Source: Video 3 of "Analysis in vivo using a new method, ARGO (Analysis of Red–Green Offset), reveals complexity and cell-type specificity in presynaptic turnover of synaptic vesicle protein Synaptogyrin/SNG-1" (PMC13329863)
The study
The authors develop a genetically encoded tandem RFP–GFP tag to measure turnover of a chosen protein in living C. elegans. A FLP recombinase switches the tag on; a heat-shock-driven Cre can later remove GFP, so that newly made protein carries RFP only. They apply it to synaptic vesicle protein SNG-1 and to UNC-11/AP180, an endocytic adaptor that promotes synaptic vesicle endocytosis.

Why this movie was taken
It is part of checking the UNC-11 tag. Mixed-stage animals of genotype bqSi506[Pneurons>Flp]; unc-11(syb10892[argo]); heSi160[Pheat-shock>Cre] behave freely on a nematode growth media (NGM) plate. Companion movies show wild-type N2 and unc-11(e47) mutant animals. This is a single-panel plate view in ordinary light; no fluorescence is shown, so colours report no marker. No heat shock is mentioned for this movie. Frame interval and playback speed are not stated; the printed scale bar reads 200 pixel, with no physical length given.

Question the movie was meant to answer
How do animals carrying ARGO-tagged UNC-11 move and look during free behaviour on a plate?

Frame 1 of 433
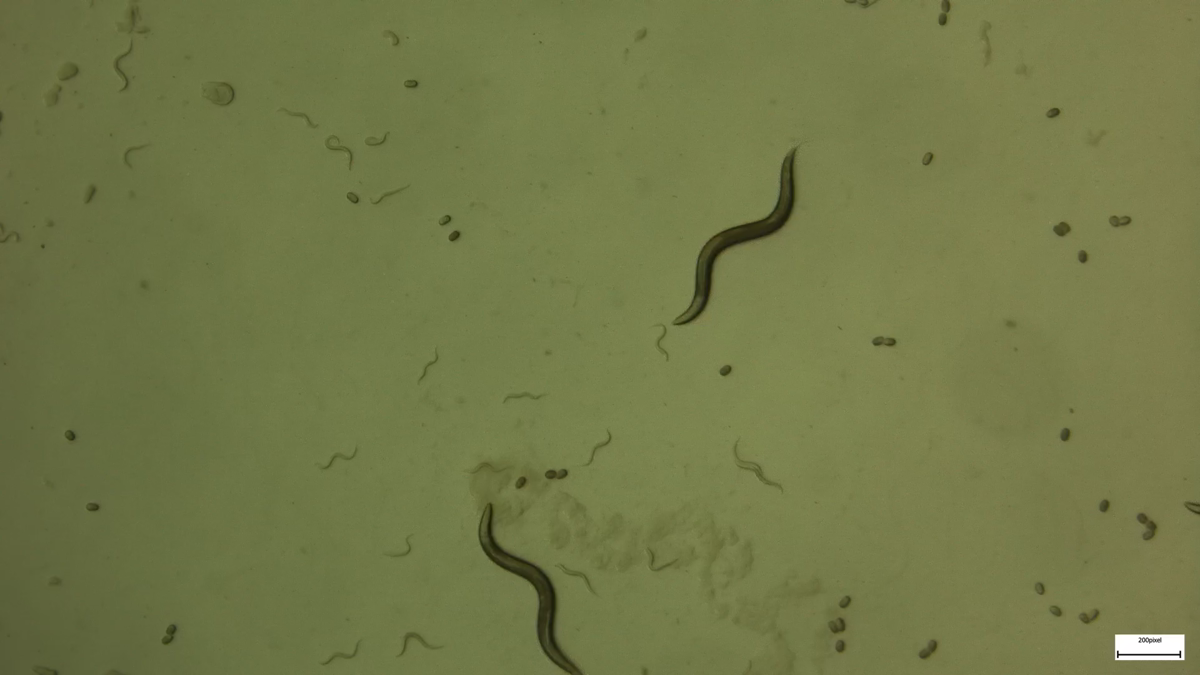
This plate carries a breeding C. elegans population whose posture and crawling serve as a readout of synaptic function. Worms crawl by passing dorsoventral bends along the body: cholinergic motor neurons contract the muscle on one side while GABAergic neurons relax the opposite side. Sustained transmission requires nerve terminals to retrieve vesicle membrane and proteins after release. From other work, UNC-11/AP180 aids this clathrin-dependent recycling and helps retrieve synaptobrevin, and its loss makes animals uncoordinated. Here UNC-11 carries the ARGO tag, switched on in neurons by FLP, so the test is whether the tagged adaptor still supports normal behaviour.

The two large animals, probably adult hermaphrodites, hold smooth alternating bends along bodies that look well filled, without coiling or kinking. Many small larvae, probably mostly L1–L2, also hold wave-like shapes, though some are hooked or curled, which could be ordinary turning. Eggs lie singly and in small groups, so animals on this plate have been laying, and the young larvae suggest that embryos are hatching. These postures fit a working motor circuit, but one still frame cannot show speed, wave propagation or reversals, nor can it exclude a mild synaptic defect.

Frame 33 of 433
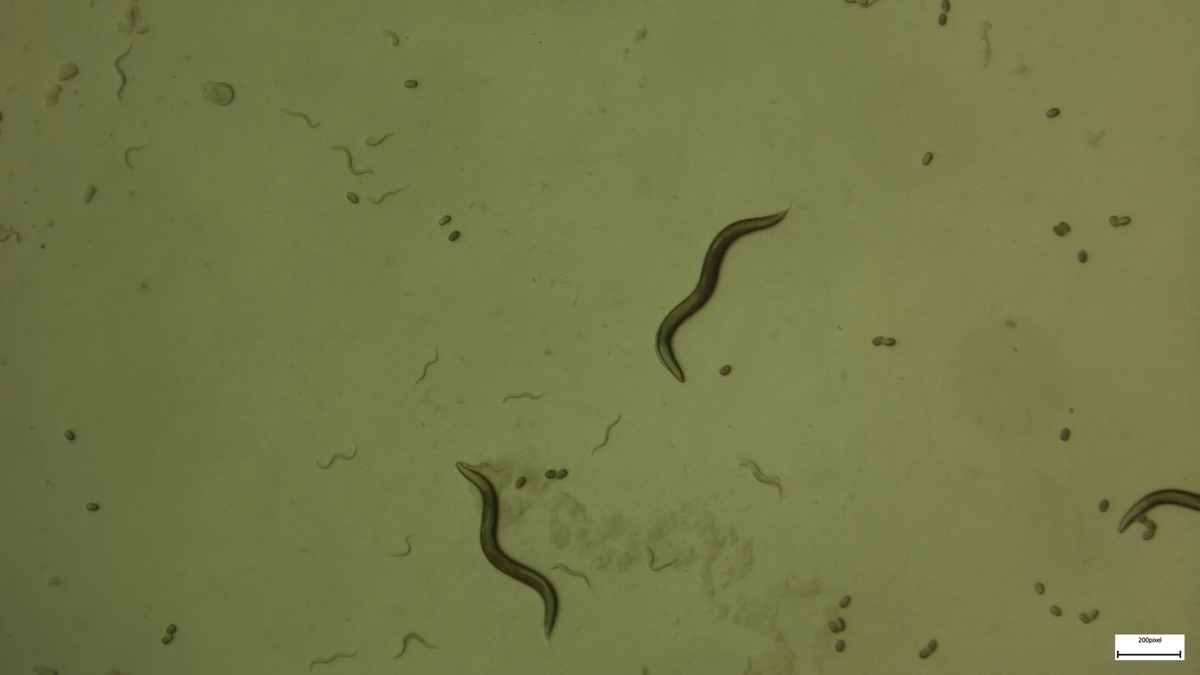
The motor circuit of both adults is producing coordinated forward crawling. Each animal advances by roughly a quarter to a third of its body length, blunt end leading, while its slender tail follows the path the body has just taken. In the upper adult the head swings from one side to the other and the bends shift tailward relative to the body. This is the pattern expected when motor neurons activate muscle in sequence from head to tail, with proprioceptive coupling known from other work to help pass bends along. A third large worm enters, apparently head first, also without kinking.

The upper adult runs onto a small larva and keeps going without a visible reversal. A curled larva has opened into a wave, which supports ordinary turning, while most other larvae barely move. Neurons with tagged UNC-11 therefore appear to sustain enough transmission for adult crawling, although the unknown frame interval leaves speed, and thus a mild defect, unresolved.

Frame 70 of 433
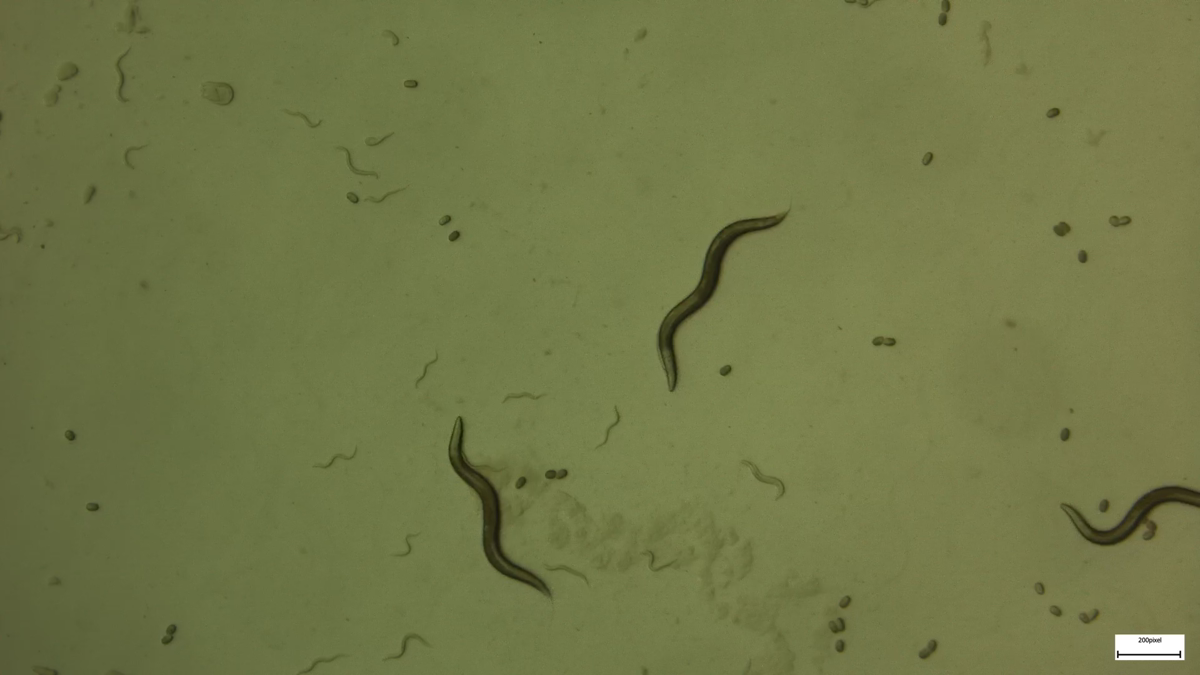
The adults now differ in locomotor state. The lower adult crawls on by roughly a fifth of its body length, more slowly per frame than before, while its head swings over into a new bend. Its trunk slides through curves that stay nearly fixed on the agar and its tail follows, so bends are travelling tailward along the body with little slip. The third worm advances and its head turns into the opposite bend, confirming that it entered head first.

The upper adult stops. Early on, its head bend deepens and then relaxes as the whole body, tail included, slips backward by about 2% of its length; after that the trunk holds its place while the head and neck sweep sideways. In other work, dedicated head motor neurons bend the head partly independently of the trunk, and dwelling worms on food move slowly and reverse often (PMC3610905). This is probably a normal pause with a tiny backing movement, although weakened transmission could also stop crawling, and only comparison with N2 and unc-11(e47) would separate these. Several larvae flex slightly with little travel.

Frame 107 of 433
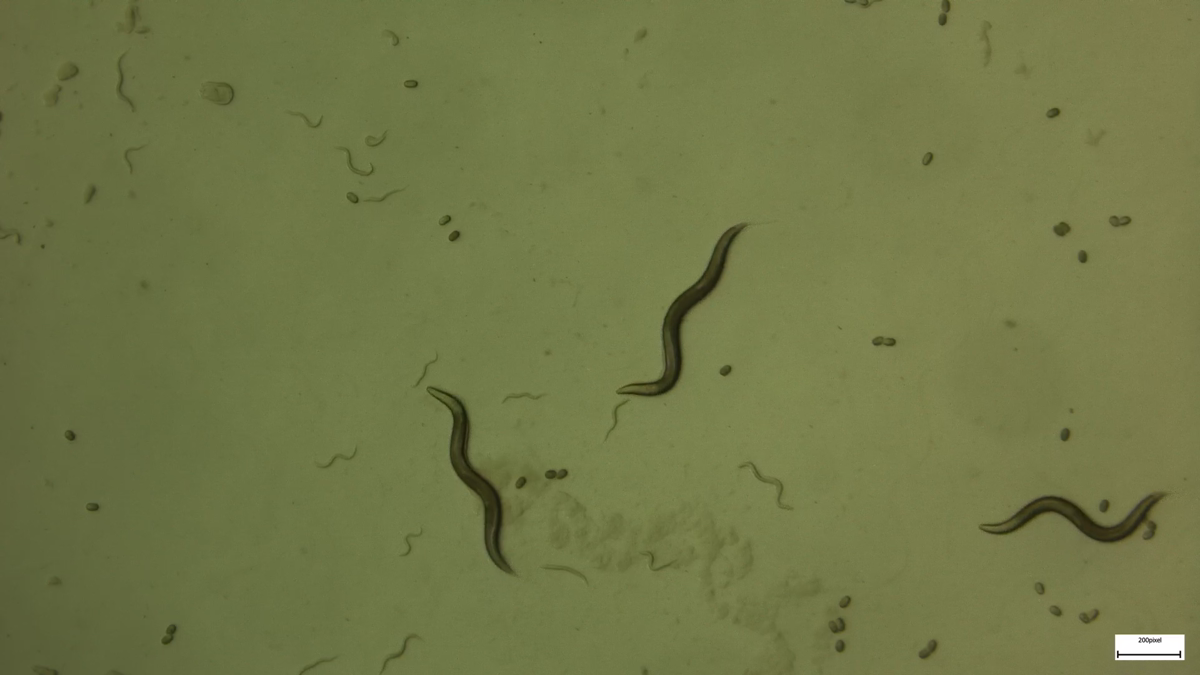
The upper adult has resumed slow forward crawling, which supports reading its near-stop as a pause rather than motor failure. Its head swings to the other side and leads into a new neck bend, while its tail draws forward along the body's path; head and trunk motor circuits are evidently coupled again. It gains about a fifth of a body length. The lower adult covers a similar distance, its head bending over mainly in the second half of the interval as its tail creeps forward.

The third worm, now wholly in view, travels roughly twice as far with smooth alternating bends. Animals of one genotype therefore crawl at quite different speeds together, so slowness at one moment probably reflects behavioural state more than a fixed synaptic deficit.

Larvae remain mostly local, though one near the adults opens from a bent shape into a longer wave and others curl. No adult coils or visibly reverses.

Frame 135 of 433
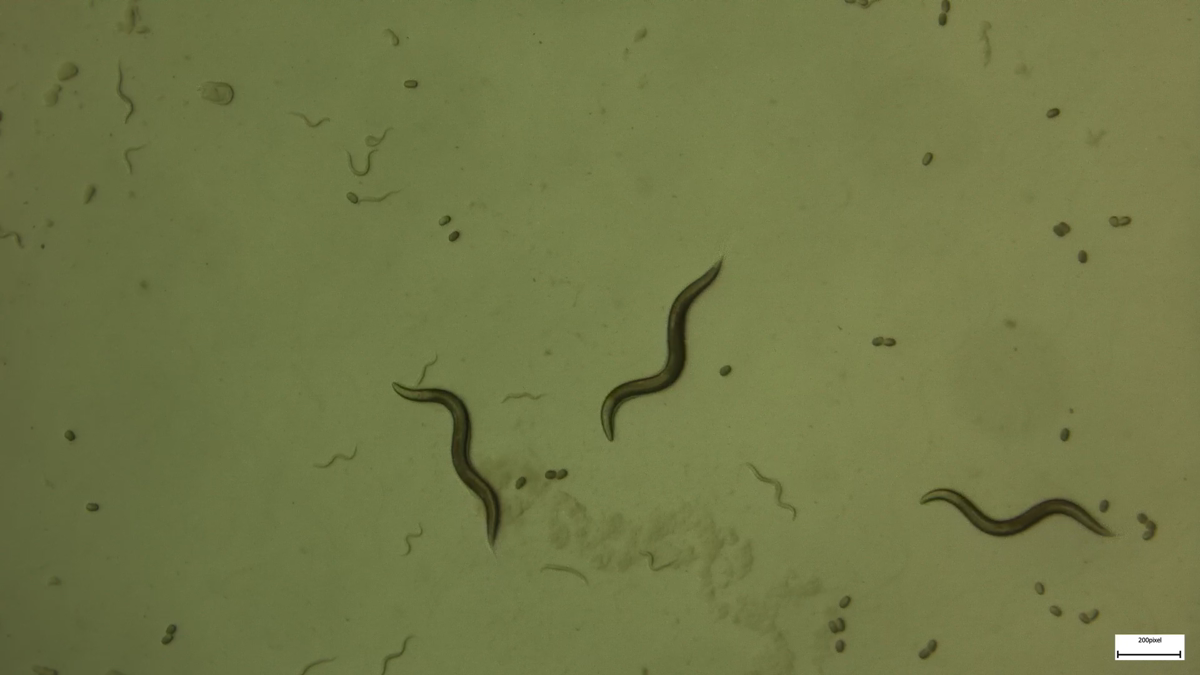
The third worm gives the clearest view yet of a complete motor wave. Its head swings into one bend, then begins the opposite one, while a body curve stays nearly fixed on the agar as the animal slides through it, so that curve passes from the front third of the body to the rear third. The worm gains nearly a third of its length with head and tail both advancing, as expected when alternating excitation and inhibition pass along the body without fading.

The other adults keep crawling forward more slowly, the upper one by about a fifth of its body length and the lower by about a sixth. The upper one crawls at a modest pace as its nose meets a larva, then bends its head over it and speeds up, without reversing; the lower one's nose passes close beside another larva and also carries on. In other work nose touch can trigger backing, mainly through the ASH sensory neurons (PMC2729924), but contact with a soft larva may be too weak, so this says little about UNC-11.

Most larvae stay put; one folds from a wave into a hook, probably ordinary flexing.

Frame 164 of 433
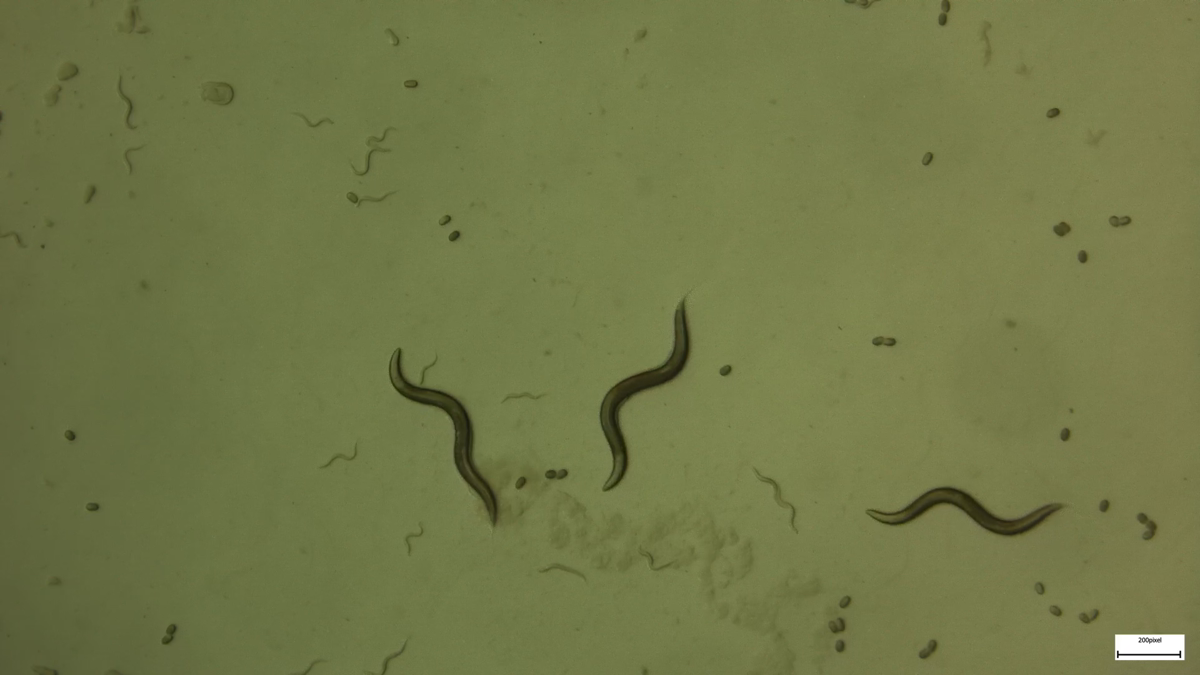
The motor circuit keeps producing forward waves in all three adults, now with a full head reversal in the middle animal. Its head first bends to one side, then swings into the opposite bend as it speeds up late in the interval, while an older curve passes from midbody toward the tail. Both ends advance about a quarter of the body length, so new bends start at the head as older ones move back along the body. The adult nearest the egg clusters covers a similar distance, with equal gains at head and tail.

The adult beside the small larva gains only about a tenth of its length, yet its head turns smoothly into a new bend. Bend generation thus persists even when it travels slowly, again suggesting behavioural state, though a mild defect remains possible.

A hooked larva in the distant pair opens into a wave and its curled neighbour unfolds, supporting ordinary flexing over fixed curling. Larvae still travel little.

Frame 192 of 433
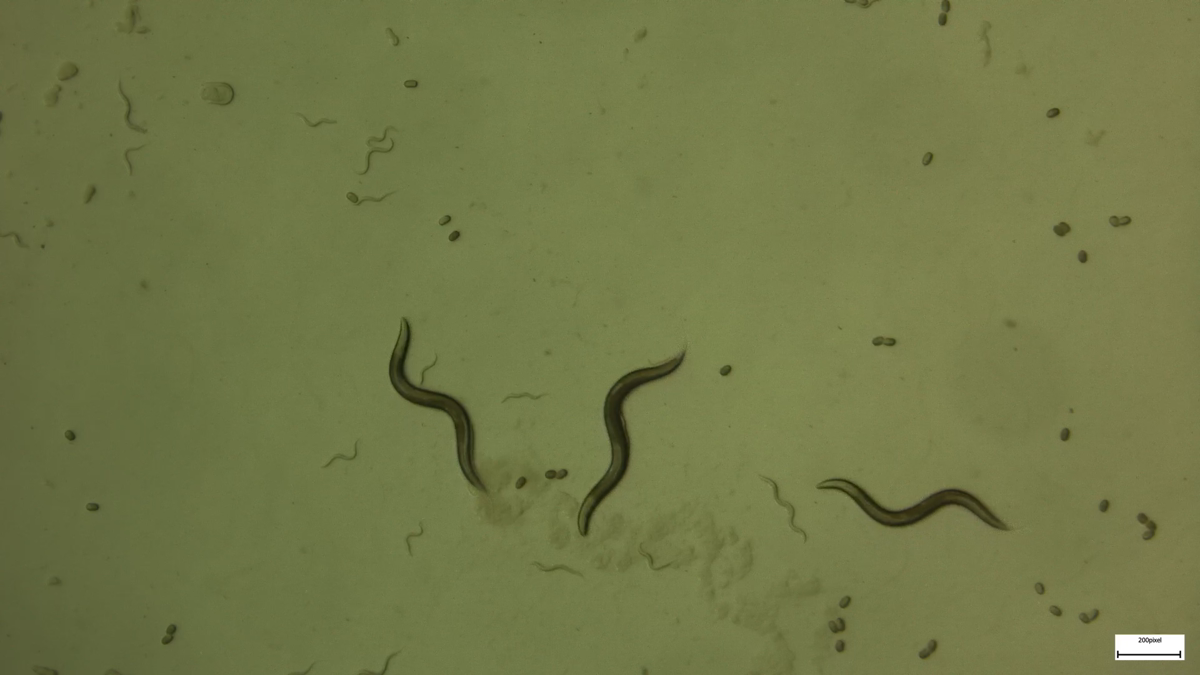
The motor circuits of the middle adult and the adult nearest the egg clusters each launch a new forward half-cycle in near step. In both, the head finishes swinging to one side by mid-interval and then begins to bend back, while head and tail gain about a quarter of the body length. In the egg-side animal, a curve in the front half stays almost fixed on the agar and ends up in the rear half, so bends still pass tailward without visible fading or slip. Repetition across cycles is more telling than one posture: neurons with tagged UNC-11 appear to keep enough releasable vesicles for continued crawling, although rhythm strength alone cannot reveal a mild recycling defect.

The adult beside the small larva gains about a sixth of its length as its head extends into a new bend, somewhat faster than before, again suggesting variable behavioural state.

The long wavy form between the other two adults is two larvae lying together, their bends fitted to each other; the pair creeps a short way. One of the distant pair of larvae curls again. No adult reverses or coils.

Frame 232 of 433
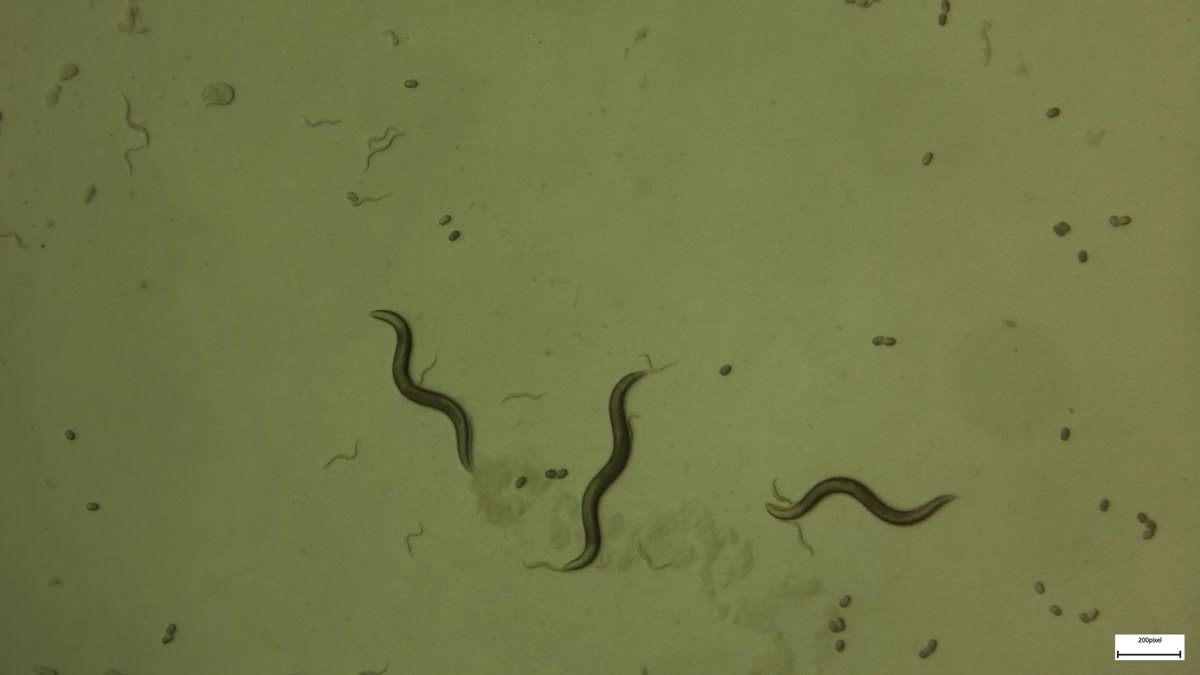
The egg-side adult's motor circuit carries on through an obstacle: around mid-interval its nose runs into the pair of overlapping larvae, and its head bends over them into the opposite curve and keeps going, with no reversal and only slight slowing at the end. The body gains over a quarter of its length. The bend that was at its head is now in the front half, and the curve behind it passes toward the tail, both nearly fixed on the agar, so bends begun by head neurons are handed along the trunk intact. The two larvae part, leaving one on each side of the adult.

The middle adult gains about a fifth of its length, then swings its head to the other side late on, ending with its nose against another larva. A larva comes into view by its tail, close to where this adult first ran onto one, so it was probably covered by the body as it slid past. The third adult advances least, about an eighth, yet its head still turns fully.

In other work, nose-touch neurons drive backing; a thin larva may be too weak a stimulus, so continued crawling does not reveal a sensory or UNC-11 defect.

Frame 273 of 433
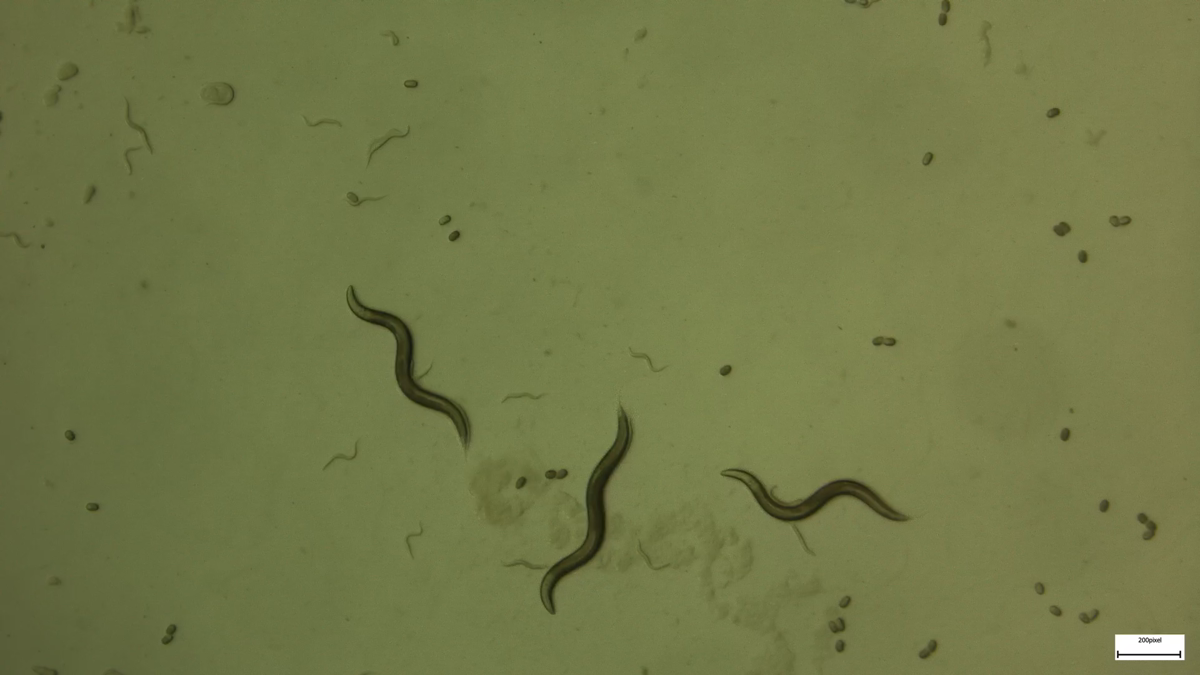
The middle adult's motor circuit completes the half-cycle begun before its nose met the larva: its head bends steadily over into the opposite curve and runs on past, with no backing. In other work, nose touch can also evoke a quick head withdrawal, but this gradual bend, during which the tail advances about as far as the head (a fifth of the body length), looks like the ordinary crawling rhythm. The larva near its tail now lies clear as a wave, supporting the idea that the adult had been covering it.

The egg-side adult crosses the two larvae without stopping and gains about a quarter of its length, but late in the interval it travels at roughly half its earlier pace. Drag from the larvae or a change of behavioural state could explain this. Its head bend peaks past mid-interval and then starts to reverse, while the older curves stay nearly fixed on the agar and pass tailward.

The slowest adult creeps about a seventh of its length, yet its head still swings fully over late on. Rhythm thus persists at different speeds, consistent with working synapses containing tagged UNC-11. The larvae mostly flex in place.

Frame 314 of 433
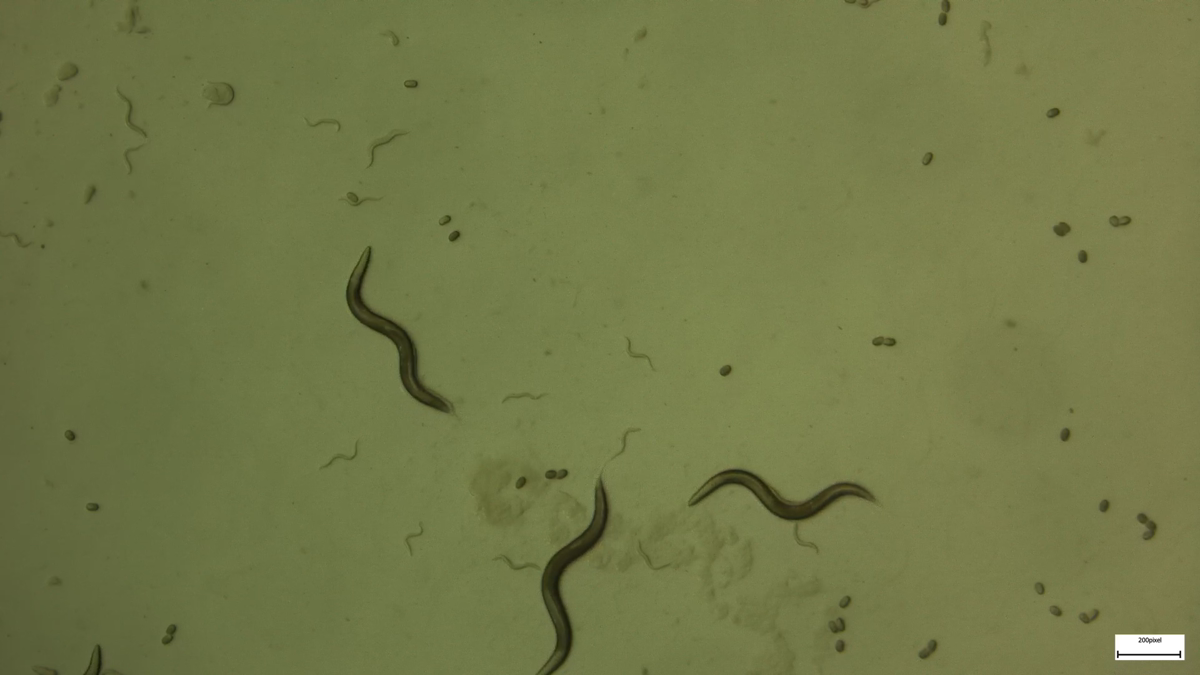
The motor circuits of all three adults keep passing forward waves, now with the middle adult fastest. Its head swings from one curve into the opposite one early in the interval, then crawls out of view while the tail advances about a third of the body length. A larva emerges at its tail, most likely uncovered as the adult slides off it.

The egg-side adult completes the head reversal it had begun and gains about a fifth of its length, its older bends now lying farther back along the body. The adult that was slowest also gains about a fifth, its head swinging over as a new neck bend forms. This pickup without a change in wave form again favours behavioural state over a fixed synaptic deficit, though only N2 could exclude a mild one.

A fourth large worm's tapered end appears at the edge, its direction not yet clear. One of the distant larvae creeps a short way along its wave; the others mostly flex in place.

